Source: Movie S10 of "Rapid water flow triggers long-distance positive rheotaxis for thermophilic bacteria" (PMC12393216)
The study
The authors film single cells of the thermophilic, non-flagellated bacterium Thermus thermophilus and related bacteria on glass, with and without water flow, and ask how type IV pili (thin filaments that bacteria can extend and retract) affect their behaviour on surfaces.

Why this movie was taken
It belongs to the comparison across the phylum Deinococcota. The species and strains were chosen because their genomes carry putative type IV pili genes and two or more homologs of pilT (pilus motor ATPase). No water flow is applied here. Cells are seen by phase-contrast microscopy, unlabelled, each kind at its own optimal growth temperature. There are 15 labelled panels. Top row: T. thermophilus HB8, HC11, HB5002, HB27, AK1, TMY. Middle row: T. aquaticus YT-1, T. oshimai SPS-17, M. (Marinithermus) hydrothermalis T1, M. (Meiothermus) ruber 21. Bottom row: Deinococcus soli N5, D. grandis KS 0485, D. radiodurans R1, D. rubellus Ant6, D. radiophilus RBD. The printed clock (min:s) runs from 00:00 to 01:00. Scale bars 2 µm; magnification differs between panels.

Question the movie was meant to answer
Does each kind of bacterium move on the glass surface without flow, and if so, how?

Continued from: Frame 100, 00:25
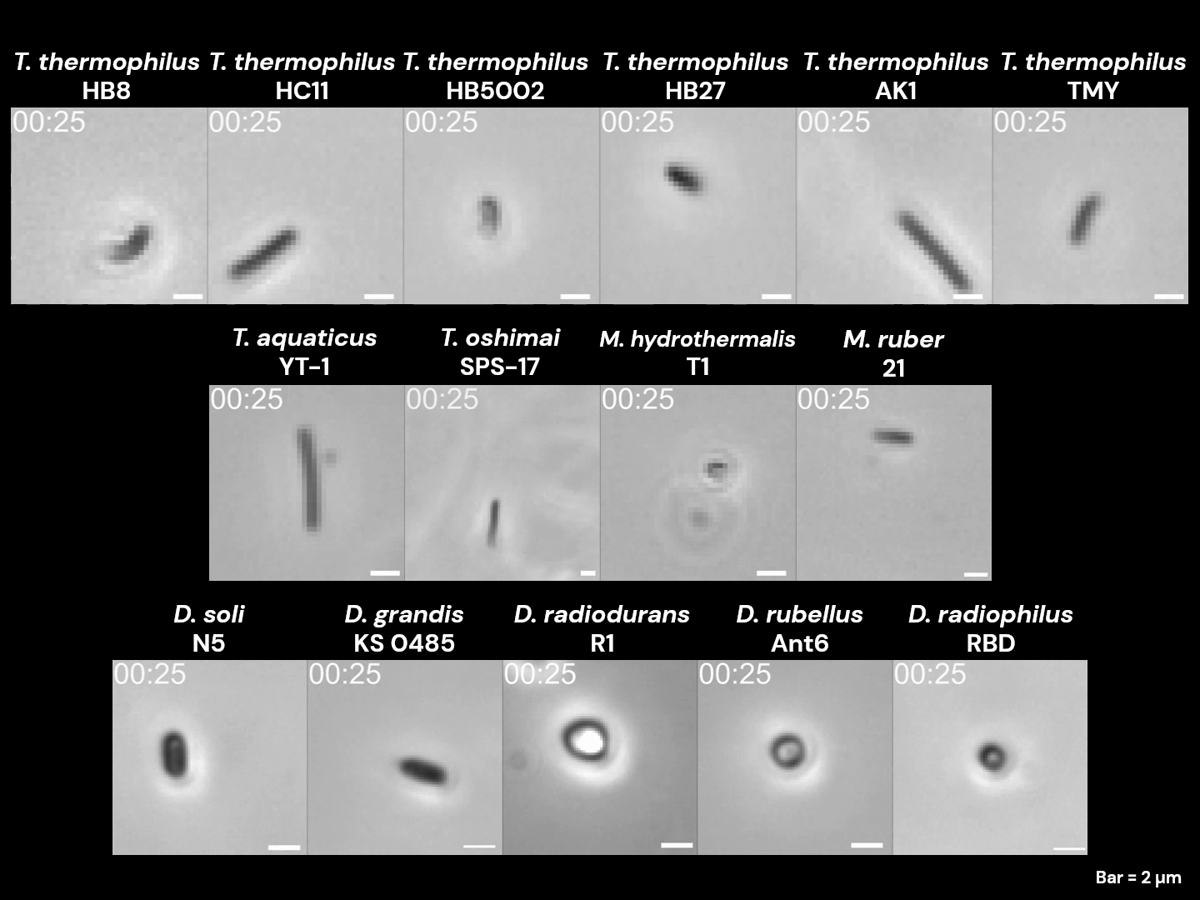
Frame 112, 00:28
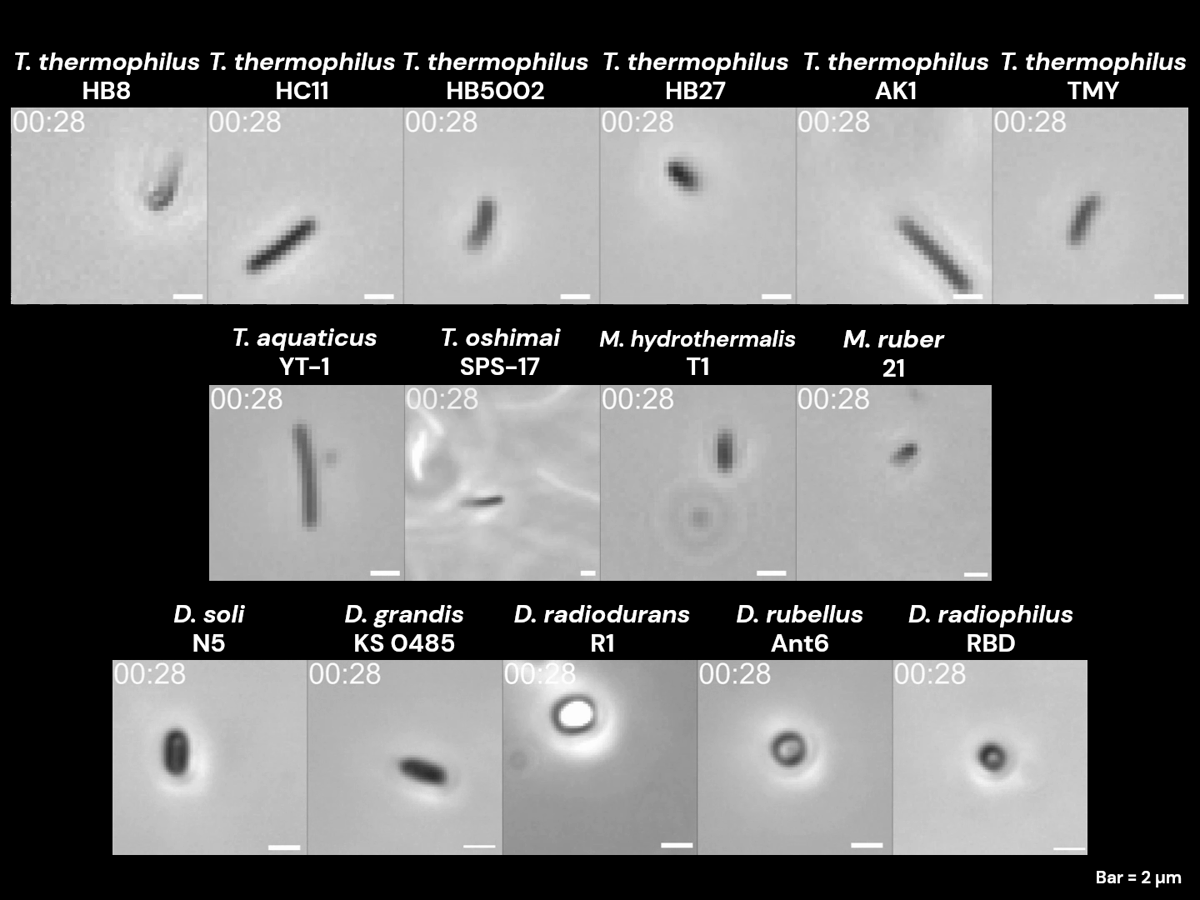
Marinithermus, upright since 00:06, lies down by 00:27 with one end about half a micrometre from where it stood. Its standing pole apparently kept its grip while the body toppled, so here too the upright posture is reversible.

HC11 slides about 1.3 µm roughly lengthwise while flat, led by the pole on which it had earlier stood. The same pole can therefore anchor a standing cell and lead a lying one, probably depending on whether pili pull it along the glass or hold it tightly in place. HB8 rises to an end-on spot at 00:26, then tilts again as its lower end shifts about 2 µm. *T. oshimai* swings through almost a right angle around one pole, its far end blurred and so lifted, although passing cells may have pushed it. HB5002 lies down by 00:28; *M. ruber* foreshortens and swings over, its held pole moving under 1 µm.

*D. radiodurans* drifts about 1.8 µm, mostly after 00:26, past a stationary speck. This is its largest shift so far, but its brighter, altered image suggests a height change, so a loosely held cell moving passively remains plausible. AK1, TMY and the other Deinococcus barely move.

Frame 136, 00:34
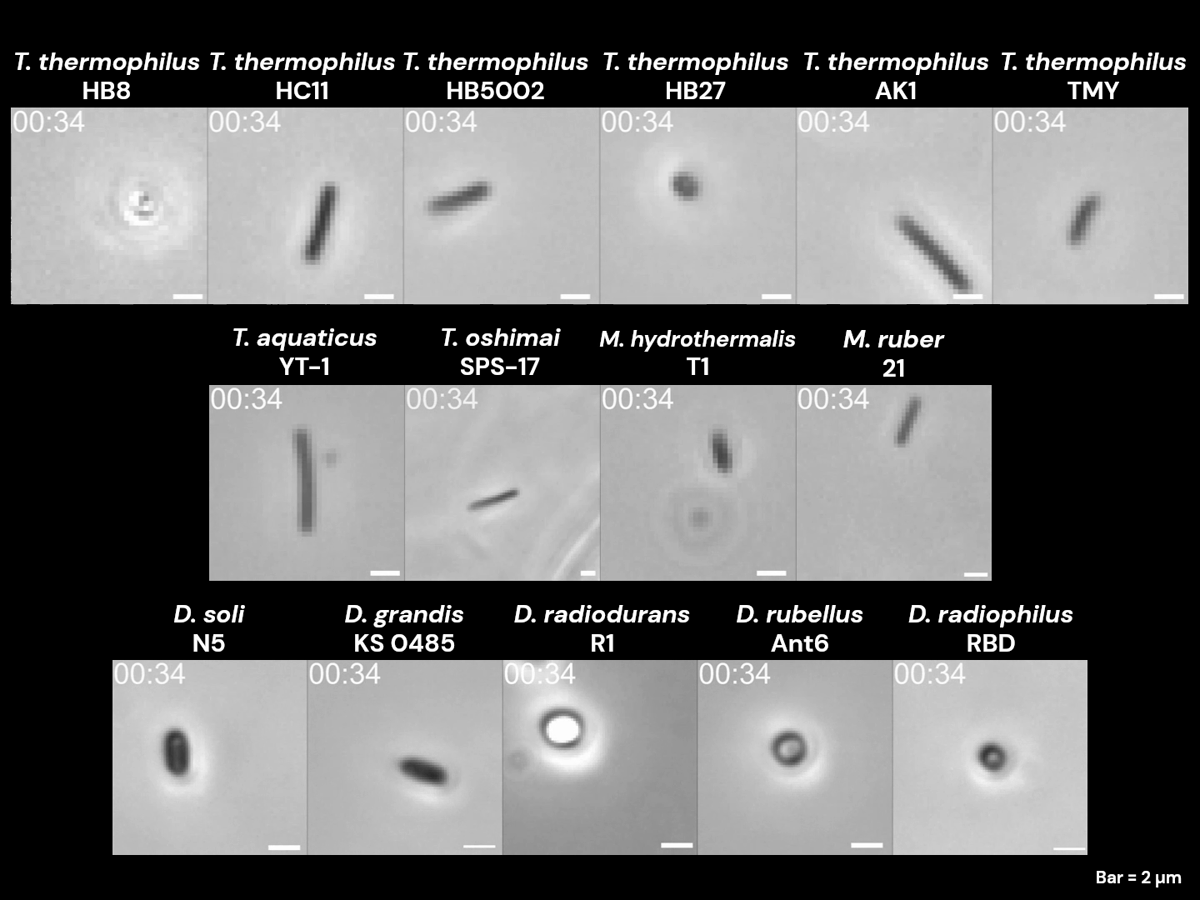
The *Thermus* and *Meiothermus* rods keep one pole held and swing the other, which re-aims the next pull. HB5002 shows it clearly: one pole stays within about 1 µm throughout while the rod flattens at 00:31, stands end-on at 00:32 and lies down again by 00:34 at a new angle. HC11 lifts its trailing pole, swings it past the upright and flattens by 00:33, then advances about 1 µm by 00:34 toward the pole that had stayed down. That pole probably anchors the turn and then leads the pull.

*T. oshimai* swings nearly a right angle about one pole and returns by 00:31; surrounding cells may have helped drive this. *M. ruber* flips over its held pole between 00:29 and 00:30, that pole moving only about half a micrometre, then turns crosswise and back on it. HB8 leans to the opposite side of its foot by 00:29, then stands from 00:31, shifting under 1 µm; HB27 is nearly upright again.

*D. radiodurans* drifts about 1.3 µm after 00:31 without a clear step, so loose tethering remains possible. Marinithermus turns slightly; AK1, TMY, *T. aquaticus* and the other *Deinococcus* essentially hold still.

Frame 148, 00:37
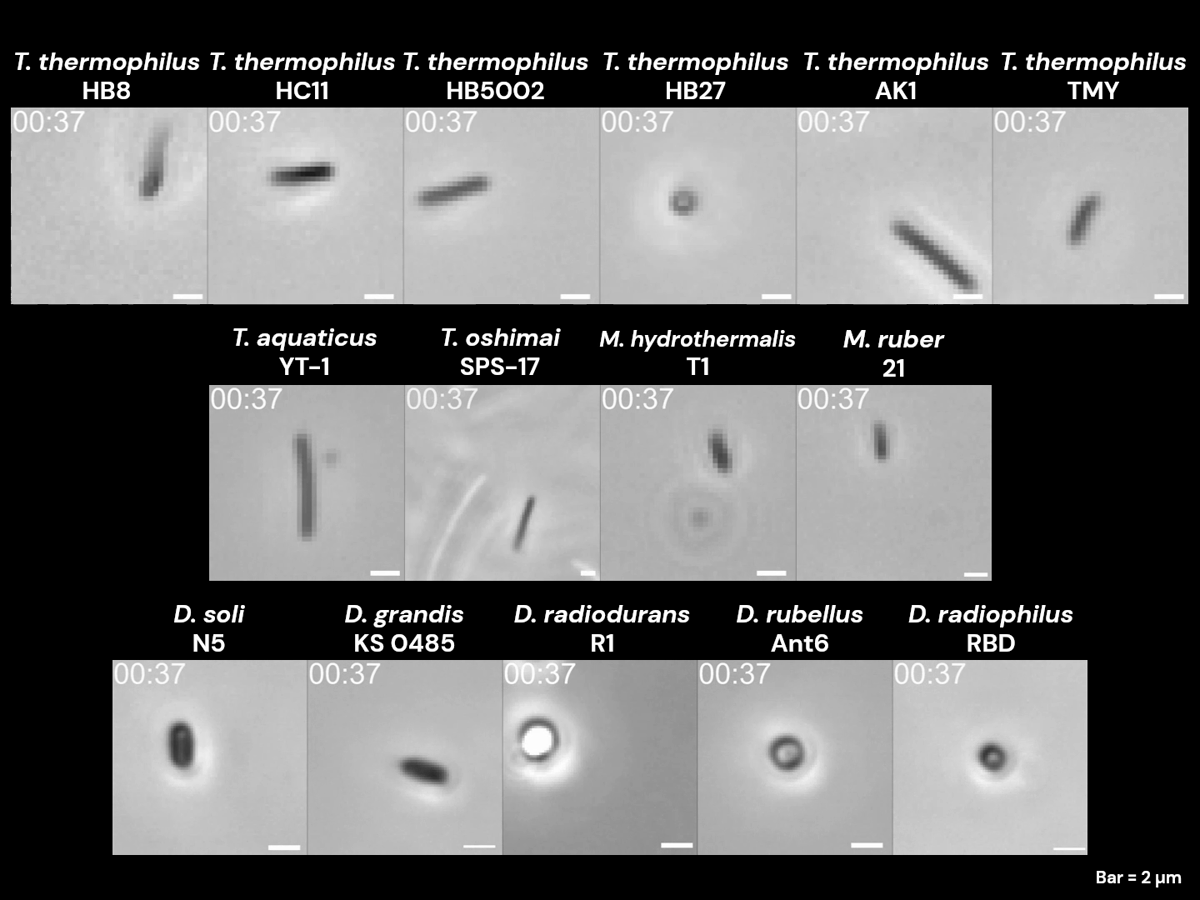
The *Thermus* and *Meiothermus* rods are again re-aiming by holding one pole and passing through the upright, and HC11 repeats the cycle clearly. Its leading pole advances about 1 µm by 00:35 as the trailing end lifts. That same pole then stays put while the rest of the rod swings round, landing nearly crosswise by 00:36. This supports one pole both pulling and anchoring, probably as its pili shorten and hold tight.

*T. oshimai* stands briefly at 00:36 and lies down steeply turned by 00:37, its pivoting pole shifting about 2 µm; a passing out-of-focus cell may have pushed it. HB8 topples from upright to oblique, its far end still blurred and so raised. HB5002 flattens about a nearly fixed pole. HB27 becomes fully end-on and shifts about 1 µm, while *M. ruber* foreshortens and moves nearly 3 µm.

*D. radiodurans* drifts another 1.8 µm, mostly after 00:35, without turning or pivoting that would implicate pili. *D. soli* shifts about half a micrometre; the others essentially hold still.

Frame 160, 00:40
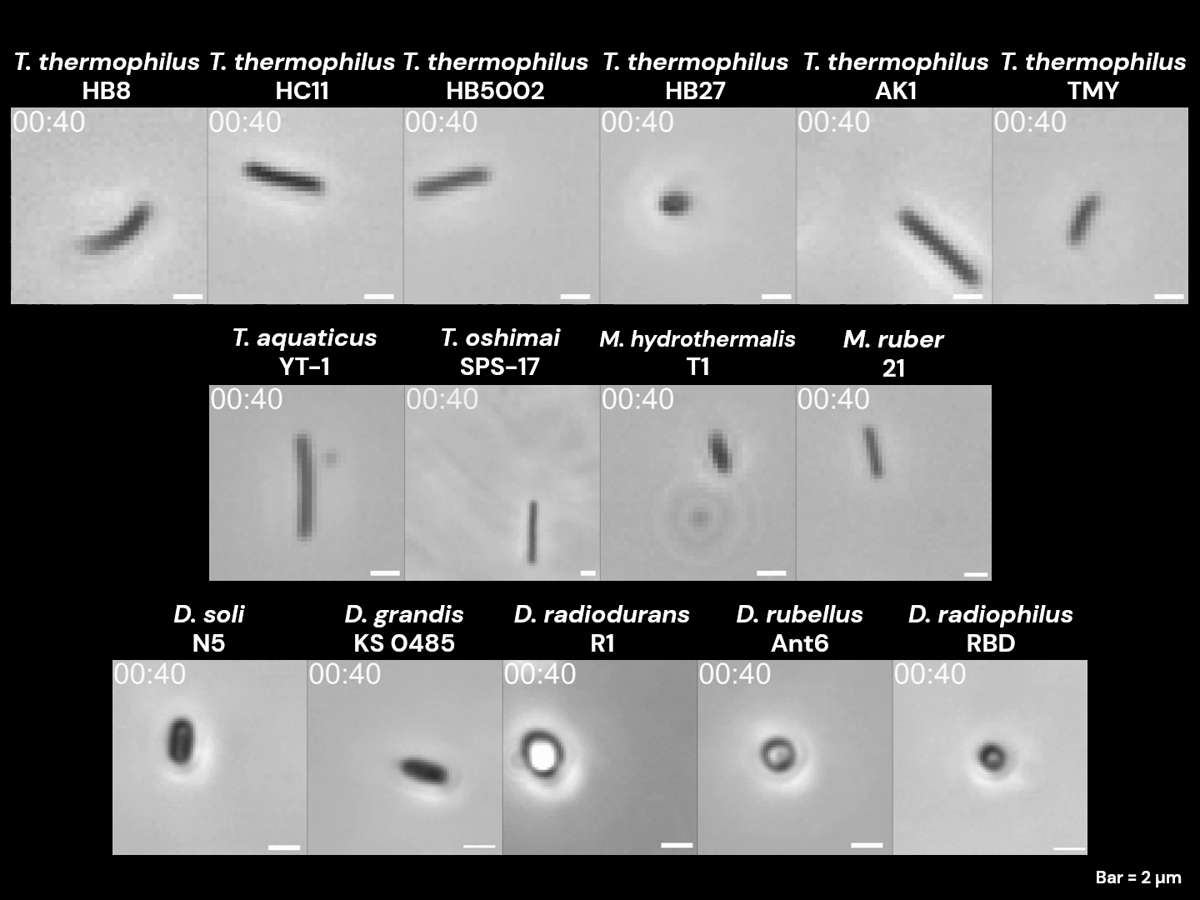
The *Thermus* and *Meiothermus* rods keep turning about one held pole, but HC11 now shows that the other pole can take over. By 00:38 it flattens to full length and slides back roughly 2 µm, away from the pole it has just pivoted on. The opposite pole, which had been raised and trailing, then stays nearly fixed to 00:40 while the former anchor swings about 1 µm. Probably newly attached pili at that second pole pull and then hold.

HB8 stands by 00:38 near its former lower end, shifts about 1 µm, then topples between 00:39 and 00:40. One end lands about a micrometre from where it stood, while the other stays blurred and raised. The flattened rod is visibly curved, so it may be bending under uneven attachment, or simply be naturally curved.

*T. oshimai* swings around one pole after 00:38, its other end moving about 3 µm; a cell passing that end could have pushed it. *M. ruber* lies flat by 00:38 and begins crawling slowly, near 0.5 µm/s, with its usual held pole in front, while HB27 starts to tip.

AK1 shifts about 0.7 µm sideways, unlike its earlier lengthwise slides. *D. radiodurans* moves about 1 µm back and looks more oval, suggesting a loosely held cell tilting. *D. rubellus* drifts half a micrometre; the others hold still.

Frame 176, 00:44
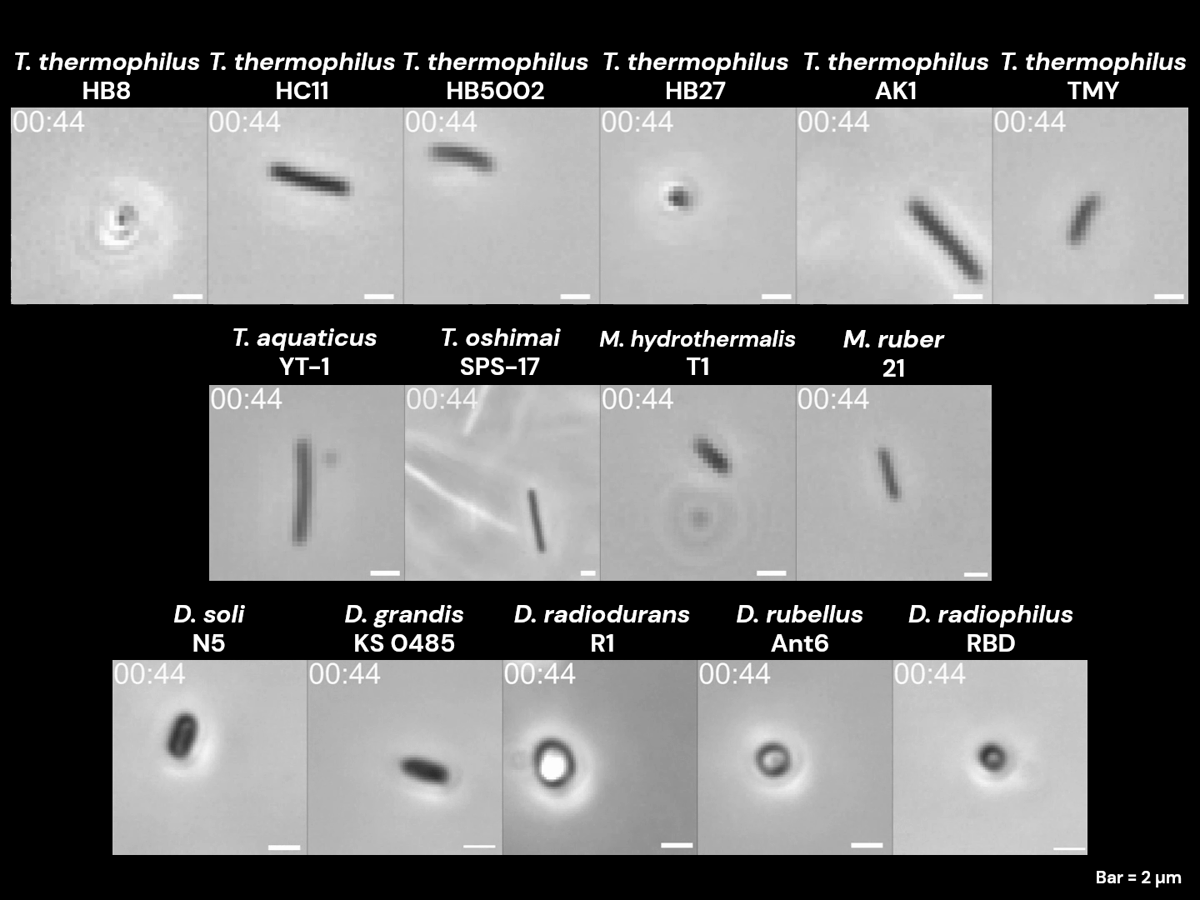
The *Thermus* and *Meiothermus* rods again combine lengthwise pulls with pivots about one held pole. HC11 stalls until 00:42, then slides about 2 µm along its axis by 00:44, both ends advancing together with little turning, toward the pole it used as its earlier anchor. At roughly 1 µm/s while flat, this fits retraction of pili at the leading pole. *M. ruber* crawls about 2 µm, steadily and nearly lengthwise, the pole that was its hinge now in front, in contrast to its earlier swings.

HB5002 keeps one pole nearly fixed as the other sweeps about 2.5 µm by 00:41; the rod then stays foreshortened and slightly blurred, so the swung pole has probably not reattached. HB8 stands at 00:42, tilts at 00:43 and stands again, showing how unsettled its free pole is. HB27 aborts its tip and returns upright. Marinithermus pivots modestly about one end.

*T. oshimai* shifts about 2 µm as out-of-focus cells pass, so pushing remains possible. *D. radiodurans* drifts about 1 µm without clear pivoting and *D. rubellus* about half a micrometre; AK1 and *T. aquaticus* move slightly, and TMY and the other *Deinococcus* barely move.

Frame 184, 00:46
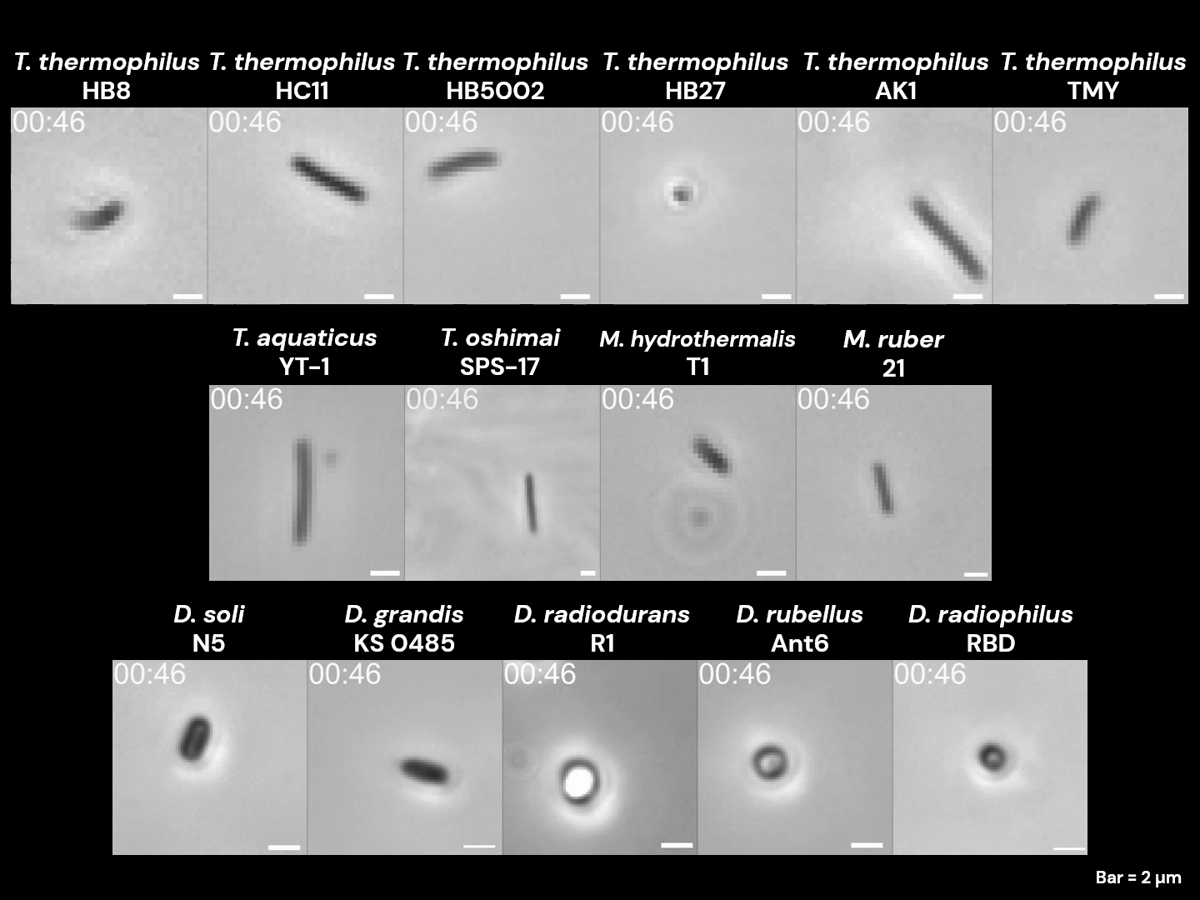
HC11 re-aims and pulls quickly, then stalls. Within about the first second it turns by roughly 10° and both ends shift 1–1.5 µm, but it stays almost fixed to 00:46, probably a retraction followed by a pause held by attached pili. *T. oshimai* advances about 2.5 µm nearly lengthwise in two steps, and the most conspicuous out-of-focus cells fade meanwhile. A stepwise pull by pili at the leading pole therefore looks likelier here than pushing. *M. ruber* also advances in steps, about 1.3 µm in all.

HB8 drifts about 0.6 µm upright, then topples by 00:46, with one end sharp near where it stood and the other blurred and still raised. HB5002 flattens while rotating roughly 25°; HB27 stays upright.

*D. radiodurans* moves about 2 µm past its stationary speck, unevenly and without clear pivoting. In most earlier seconds it moved only 0.1–0.4 µm, little for a free cell this size, so it is probably held loosely and slips now and then; whether pili pull it cannot be told from a rounded cell. *D. soli* shifts about 0.8 µm; the others hold still.

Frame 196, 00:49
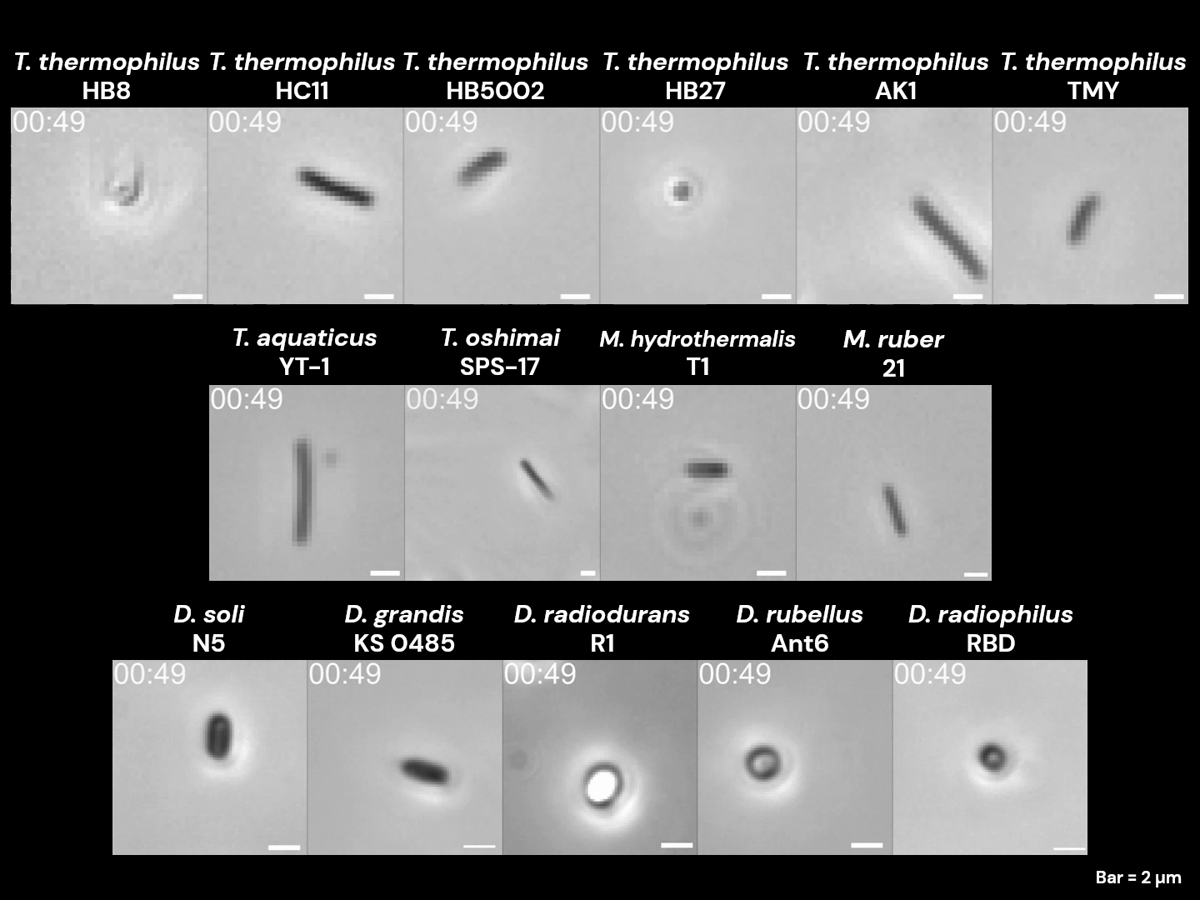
The *Thermus*, *Meiothermus* and *Marinithermus* rods keep re-aiming about one held pole. Marinithermus now shows this best: one pole stays put while the other sweeps about 2 µm, turning the flat rod by roughly 45°, mostly after 00:47. It is the same pole on which the cell stood earlier. A neighbouring out-of-focus object does not move, arguing against bulk drift. Probably pili on the free end pull it sideways, although thermal swinging could contribute.

*T. oshimai* foreshortens by 00:47 and swings beneath its more stable pole, which still shifts about 2 µm, before lying down at a new angle. HB5002 loosens one pole again, shortening and steepening. HB8 flattens briefly, stands by 00:48, then leans to another side by 00:49, its foot ringed and its raised end a blurred streak.

*M. ruber* slides about 2 µm, mostly lengthwise, consistent with steady reeling-in. HC11 only turns, shifting under 1 µm overall.

*D. soli* turns and moves about 1.4 µm, mostly after 00:48; *D. radiodurans* drifts about 1.5 µm. Both remain compatible with loose tethering. HB27 stays upright; the others barely move.

